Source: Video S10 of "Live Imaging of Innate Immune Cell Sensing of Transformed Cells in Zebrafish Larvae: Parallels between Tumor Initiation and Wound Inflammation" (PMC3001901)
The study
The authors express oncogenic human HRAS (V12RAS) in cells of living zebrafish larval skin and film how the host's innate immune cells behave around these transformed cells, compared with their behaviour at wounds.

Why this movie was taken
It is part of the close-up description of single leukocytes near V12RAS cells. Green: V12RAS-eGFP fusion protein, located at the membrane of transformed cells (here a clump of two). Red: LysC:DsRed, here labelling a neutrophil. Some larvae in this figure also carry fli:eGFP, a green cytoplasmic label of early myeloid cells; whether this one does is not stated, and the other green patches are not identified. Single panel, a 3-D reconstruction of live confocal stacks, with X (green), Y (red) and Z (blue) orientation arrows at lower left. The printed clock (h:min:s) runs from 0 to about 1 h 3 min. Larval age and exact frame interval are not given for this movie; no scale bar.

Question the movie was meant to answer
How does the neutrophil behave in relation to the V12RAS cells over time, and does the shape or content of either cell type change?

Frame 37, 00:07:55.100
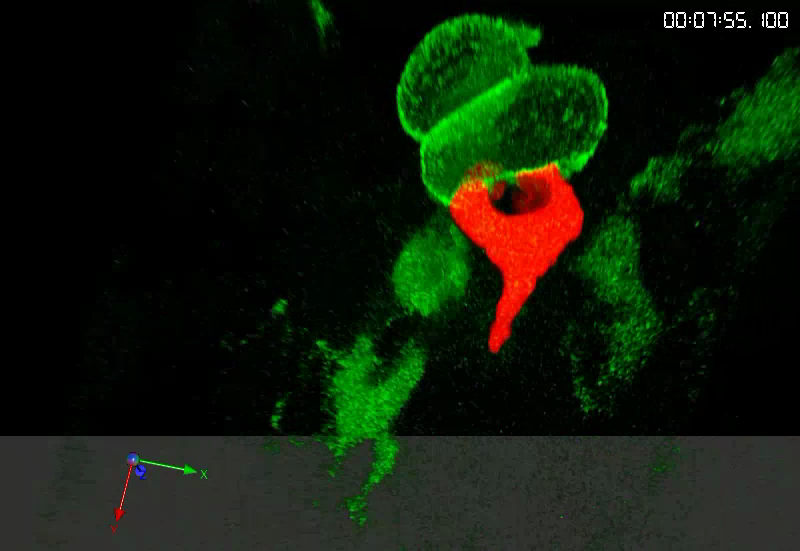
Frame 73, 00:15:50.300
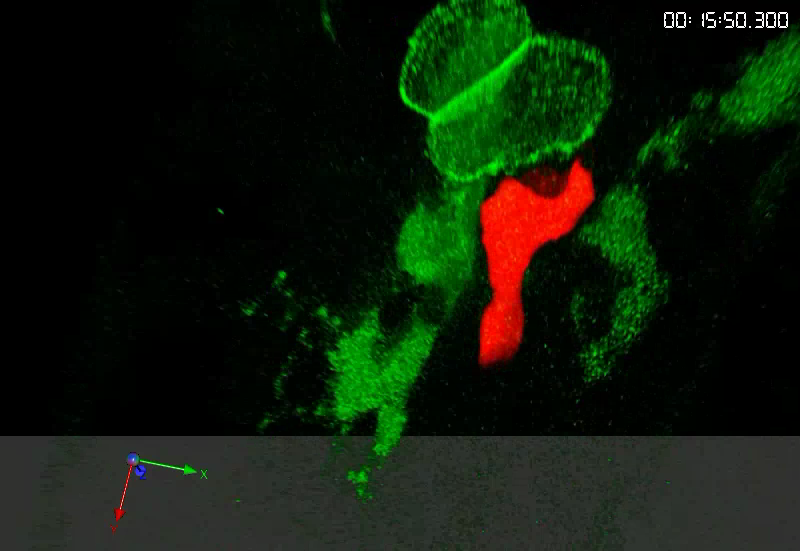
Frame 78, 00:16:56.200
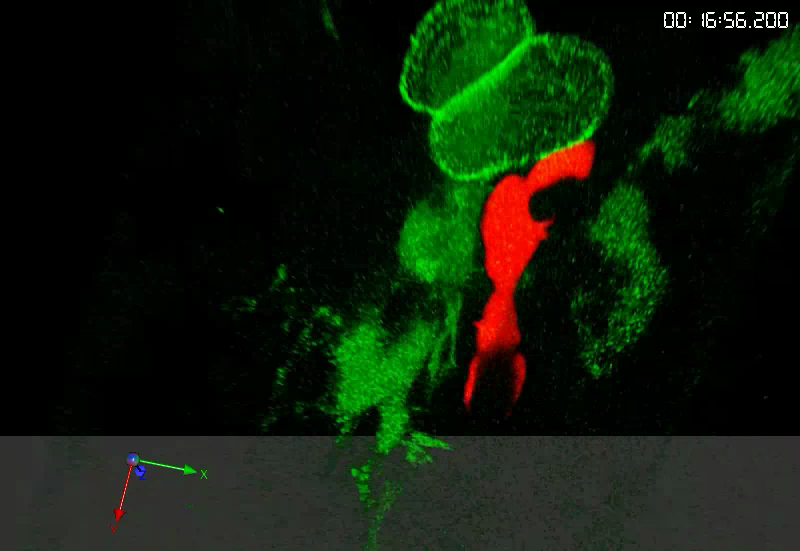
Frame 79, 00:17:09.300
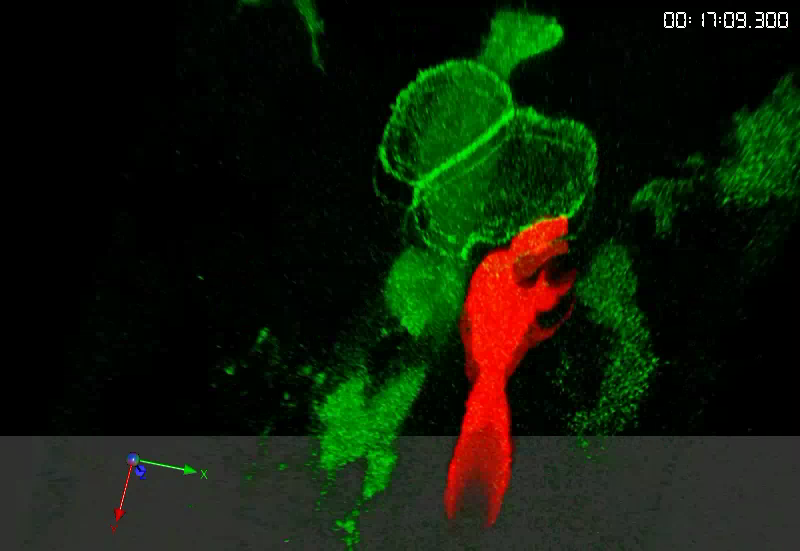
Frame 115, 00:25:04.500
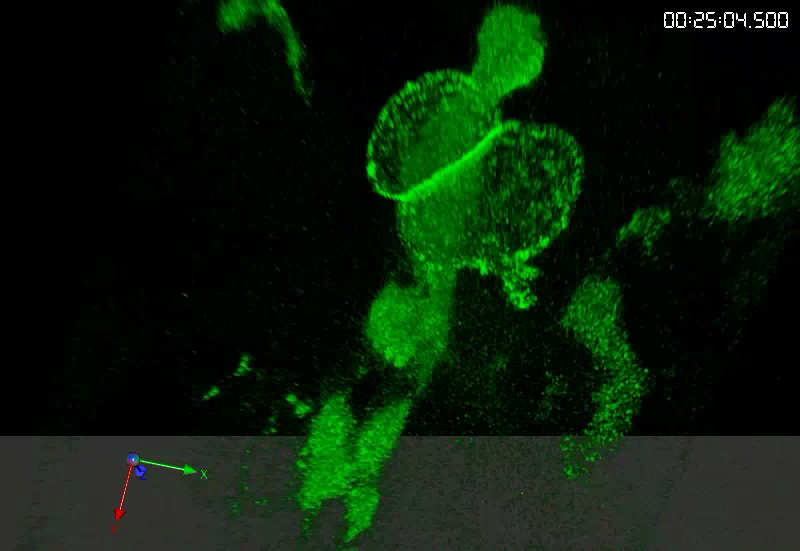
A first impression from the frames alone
Transformed cell pushes out membrane where the neutrophil lets go. The frames show three outgrowths of V12RAS-eGFP membrane on the face or corner the neutrophil had held: a tuft at about 6:10 while it still held elsewhere, a smaller one at 13:25 to 14:17, and a hollow, narrow-based bulge at about 24:25, minutes after separation, which becomes ragged and is then withdrawn. It is known that pressure-driven blebs form where membrane loosens from cortex, and that active RAS promotes ruffling. My inference is that contact leaves a locally weakened or signalling-primed cortex. Pulling on adherent membrane could explain the early tufts but not a bulge growing with no neutrophil touching it. Later folding of the same face without contact means intrinsic RAS-driven activity could also suffice. There are only three events in one cell.

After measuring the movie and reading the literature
Transformed cell bulges after a neutrophil leaves
In one living fish, a cancer-gene-bearing skin cell puffed out one balloon-like bulge of its outer membrane about three minutes after a white blood cell let go there, but only one of about seven such releases did this, and the film cannot show that the touch caused it.

First, what is missing: no leukocyte-free V12RAS cells, no normal cells touched by neutrophils and no cortical reporter are available here, so the claim that contact causes the outgrowths is untested. The tests that could be run do not favour it.

A neutrophil crawls over a two-cell V12RAS clump, lets go and leaves. Of the three outgrowths claimed, two are clear.

The first is exact in time. Between frames 28 and 29 the red edge slides off the right corner and in that 13-s step a ragged tuft of V12RAS-eGFP membrane appears, 14-16 px high at frames 31-32. The neutrophil returns and wraps it; Figure 5D is a still from about then, presented as engulfment. The tuft resembles the transformed-cell tethers the paper reports; pulling is inferred.

The second, at frames 61-66, is mostly the corner of a dent, scarcely above background.

The third is the interesting one. The neutrophil leaves the face at about frame 96. The lip swells from about 103, and at 112-113 is a hollow, narrow-necked ball 46-48 px high; it turns ragged and nearly vanishes by 131. Local contact had ended about 3 min before. Shape and kinetics are those of a bleb. Torn frames 111, 114 and 124 were not relied on.

Contact is a weak explanation. About seven releases can be counted by eye; one gave a hollow bulge and two gave any clear outgrowth. After the release at 42-44 the face was smooth (0.96 px). 93% of the scanned arc had been touched, so position says little. Tissue jumps at 103 and 109 coincide with onset and growth. A smaller outgrowth appeared at frame 140, ten minutes after contact. In favour, the contacted face was rougher than the free face during the event, 6.4 against 1.4 px.

One of five other movies offers a partial repeat. In Video S11 a touched corner bears a bulb-ended spur for about 20 min after neutrophils leave, but the same corner bore one about two thirds as large at the start, with no neutrophil in view. In Video S8 a V12RAS cell pushes out a lobe before visible contact. HRasV12 skin cells are reported elsewhere to make dynamic protrusions.

Verdict: one tether-like tuft, of a kind the paper reports, and one probable bleb not found in the passages read. Intrinsic activity is the likelier cause; contact-primed blebbing is possible, at about one in five.

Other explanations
(a) Contact leaves a weakened, primed or nibble-damaged cortex (first reader), about 25% for event 3. For: arises on a recently released face; free face smoother (6.4 v 1.4 px); S11 spur grows after neutrophils leave. Against: hollow bulge after only 1 of about 7 releases; face smooth at 43-50 (0.96 px); 93% of the arc touched; similar S11 spur with no neutrophil in view. No green fragment was tracked away.
(b) Intrinsic protrusion without contact, about 45% (preferred). For: S8, S11, frame 140 outgrowth, published dynamic protrusions of HRasV12 keratinocytes. Against: free face quiet; earlier unseen contacts possible in every movie.
(c) Tissue twitch as trigger, about 20%. For: lip begins at the 103 jump, bulge plain at the 109 jump, small outgrowth after the 137 jump. Against: the 79 and 124 jumps gave no new bulge; frames just after later jumps were not all inspected.
(d) Imaging artefact, about 5% for event 3: the bulge is consistent across intact frames 110, 112, 113, 115-120. For event 2, a dent corner is about 60%.
(e) An unlabelled or faint green leukocyte pulling, about 5%: not seen, cannot be excluded.

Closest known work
Nearest opened: PMC3001901 (source, same movie): tethers left on departure and mutual protrusions. Left as new: only one hollow, detached-from-contact bulge about 3 min after release.
PMC4221567 (opened by passages): HRasV12 zebrafish epidermal cells show dynamic protrusions, HRasWT cells keep their shape; returned passages do not tie them to neutrophil departure. This makes intrinsic activity sufficient in principle.
PMC5532237 (opened by passages): Dictyostelium blebs start preferentially from concave membrane; no cell-cell contact.
PMC7226149 (opened by search only): no passage on tethers, blebs or nibbling.
Not opened, abstracts only: PMC2994655 (membrane-to-cortex attachment in zebrafish progenitors); PMC8850298 (trogocytosis review).

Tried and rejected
Cumulative phase-correlation drift and inner-edge tracing mis-traced the outline; replaced by template tracking and outermost-edge tracing. A position-matching test has little power, since 93% of the arc was touched. Maxima near 88-105 deg were ignored because of the adjoining green column. Roughness after about frame 150 was not used: the free face becomes equally ragged as signal fades. In Video S11, excess away from the right corner was treated as segmentation noise. Roughness at the lower left of the near cell in frames 1-15, already there at frame 3 where no neutrophil was visibly attached, was not counted as an event but also speaks against contact being needed.

